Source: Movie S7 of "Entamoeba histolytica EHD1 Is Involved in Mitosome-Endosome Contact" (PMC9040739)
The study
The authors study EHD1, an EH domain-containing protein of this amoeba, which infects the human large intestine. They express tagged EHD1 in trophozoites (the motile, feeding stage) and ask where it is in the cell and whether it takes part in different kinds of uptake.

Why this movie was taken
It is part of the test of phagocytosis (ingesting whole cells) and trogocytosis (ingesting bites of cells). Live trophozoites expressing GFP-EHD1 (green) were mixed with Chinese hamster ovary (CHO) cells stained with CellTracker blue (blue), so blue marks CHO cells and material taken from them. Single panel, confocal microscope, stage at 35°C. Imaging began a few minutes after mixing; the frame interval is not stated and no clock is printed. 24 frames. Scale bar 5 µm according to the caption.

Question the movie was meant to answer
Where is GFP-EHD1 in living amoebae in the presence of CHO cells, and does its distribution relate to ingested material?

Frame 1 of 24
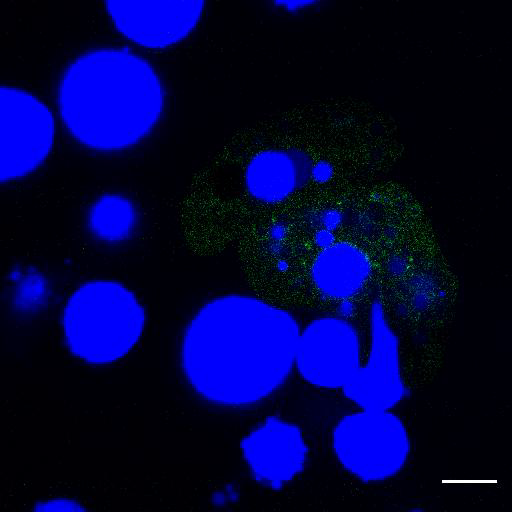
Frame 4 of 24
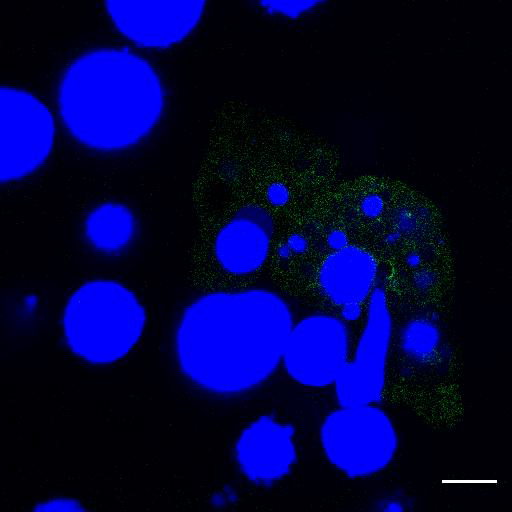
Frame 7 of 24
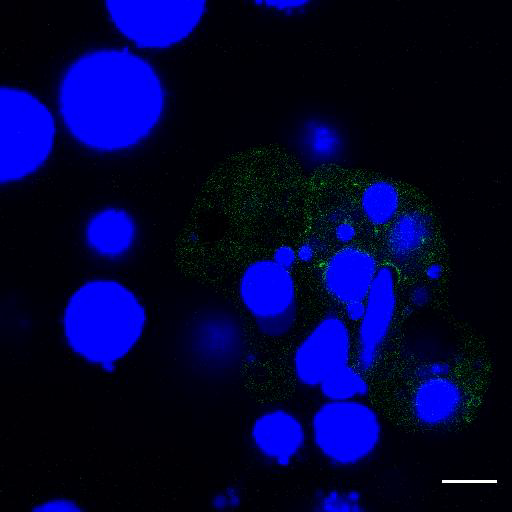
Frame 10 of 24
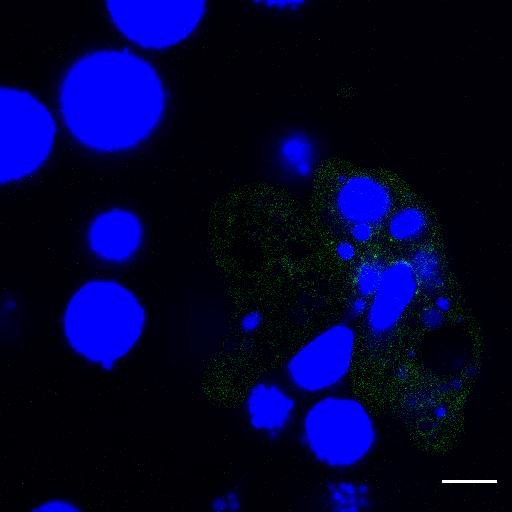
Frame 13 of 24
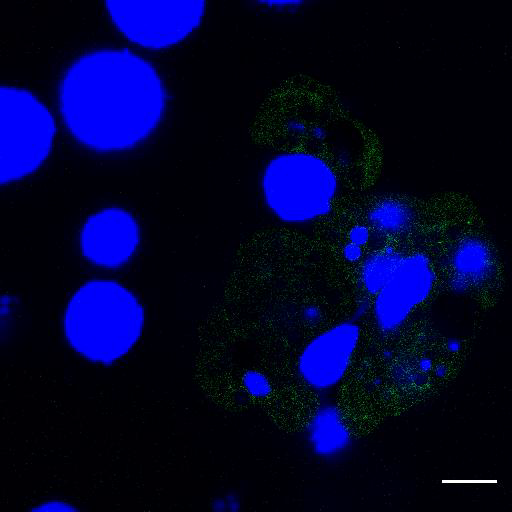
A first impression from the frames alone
GFP-EHD1 caps a nearly dye-free space ahead of the prey tip before the bite separates. Seen: an EHD1 arc sharpens at frame 4 and becomes a cap at frames 5-6. It bounds a dark or only dimly CellTracker-positive space about 1-2 µm wide, and the prey tip then advances to meet it by frame 7. The sides of the tongue and the neck show no comparable coat. Inference: the cup membrane at this end is not tight on the prey, so a pocket may be made first and filled afterwards. EHD1-bearing endosomes could add membrane there, or a pre-existing vacuole could join the cup. This would place EHD1 at cup extension rather than at cutting of the neck. A neighbouring vacuole being compressed by the tip remains possible.

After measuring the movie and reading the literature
One bite: protein cap over a gap
In one of three feeding contacts in this movie, the membrane protein EHD1 forms a bright cap over a nearly dye-free gap about 1.5 to 2.7 µm deep at the inner end of a tongue of prey cell, and the tongue fills the gap at about the frame in which the bite separates; whether the gap belongs to the feeding cup or to a neighbouring vacuole cannot be told from one optical plane.

The tests that would decide the meaning, a fluid dye in the medium, z-sections through the event, knockdown and a GFP-only control, are not in this material, and the event was seen in one of three prey contacts. What follows concerns that one bite.

An amoeba that feeds by trogocytosis draws a tongue of a living cell into a narrow invagination and cuts it off. The first reader saw a cap of GFP-EHD1 over an almost dye-free space at the tongue's inner end before the cut. That description holds. The cap exceeds the brightest of 200 random cytoplasmic sites in each of frames 4-7 and in no other frame from 1 to 10, widely at 4 and 6, narrowly at 5 and 7. Beneath it green falls to 2-4 against 14-15 in cytoplasm, and blue is 46-53 against about 253 in prey. Its depth shrinks from 2.7 to 2.2, 1.5 and 0.5 µm over frames 4-7, because the tip advances while the cap stays within 6 px. The largest step, 14 px, falls between frames 6 and 7, when the bite also detaches. Resting cells show no focus or stage shift.

The interpretation stays open. I lean to the blind end of the cup: no partition is resolved between gap and prey, whereas the one between tongue and older inclusion is detected under stronger blue. Several results go against this. In the dextran and transferrin movies, cups that look open lack a distinct EHD1 coat and gain one once internal. The other two contacts here have no cap. A vesicle bearing EHD1 touches the cap at frame 6, and a tightly apposed vacuole would look alike. The gap's blue is above cytoplasm, so a tight cup sloping out of plane is possible. A role in cup extension is not supported, since the roof does not advance while bright; the late filling may be the cut tongue being released (inference). The bare flanks say little, as little cytoplasm lies beside them.

The paper reports EHD1 at the cup/tunnel and on some trogosomes, with patches at vesicle contacts, and Fig 9 marks the cup base in a fixed cell. New here is only the gap and its filling near separation. Related live work places AGCK1 and EhLTP3 on the tunnel, and a review describes bridges between old and new trogosomes. If medium dye fills the gap before separation, the gap belongs to the cup.

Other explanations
1. A separate EHD1-coated vacuole in front of the tip, compressed by it or fusing with the cup; about 30%. For: EHD1 rings on vacuoles are usual in this strain and appear mainly after closure; vesicle at the cap in frame 6; the other contacts lack a cap. Against: no partition resolved, matched shape.
2. A tight cup sloping out of the plane, the gap being a section beside or below the prey tip; about 20%. For: gap blue 46-53 against 33-39; neighbouring objects move through the plane at frames 5-7. Against: static cells hold focus; steady tip advance in frames 3-6.
3. EHD1 at a vacuole-vacuole contact, as the paper describes; may explain the left wall, but the brightest part is on the far right. Compatible with 1 or the main reading.
4. Noise, drift, bleed-through or saturation; under 5%. The arc exceeds the null in four consecutive frames, two of them thinly.

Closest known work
NEAREST: PMC9040739 (source; opened): same protein, movie and general site (cup/tunnel, trogosome). Left as new: one dye-free gap under the cap and its filling at about bite separation.
PMC5524646 (opened by keyword): live trogocytosis of CHO cells; GFP-AGCK1/2 on the tunnel, lost from new trogosomes. Other proteins; no capped gap in the passages read.
PMC8109825 (opened by keyword): EhLTP1 at the pincer tips, EhLTP3 lining the tunnel until the trogosome forms. Similar staging, different protein and site.
PMC8616307 (review; opened by keyword): tunnel, closure with uncertain scission proteins, and a tubular bridge often found between a mature and a new trogosome, a possible relative of a gap beside an old inclusion.
PMC10356898 (abstract only): late endosomes/lysosomes delivered to forming phagocytic cups in RPE1 cells.
PMC6281616 (abstract only): mammalian EHD1 bulges model membrane tubes in vitro.

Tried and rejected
Focus/stage drift: rejected with static CHO cells. Chance arc in grainy green: rejected with a random-site null, thinly for frames 5 and 7. Green hidden by saturated blue: rejected as a full explanation, as the inclusion/tongue partition shows at equal or higher blue. Bare flanks as evidence of polarity: rejected, little cytoplasm there. Repeat in S7: two other contacts by eye, no cap; automated search gives two weak hits outside the event and misses frame 4 of the event, so it is of limited value. Repeat in fixed S6: no open cup seen. Dextran/transferrin movies: no capped open cup, coats mainly on internal compartments.

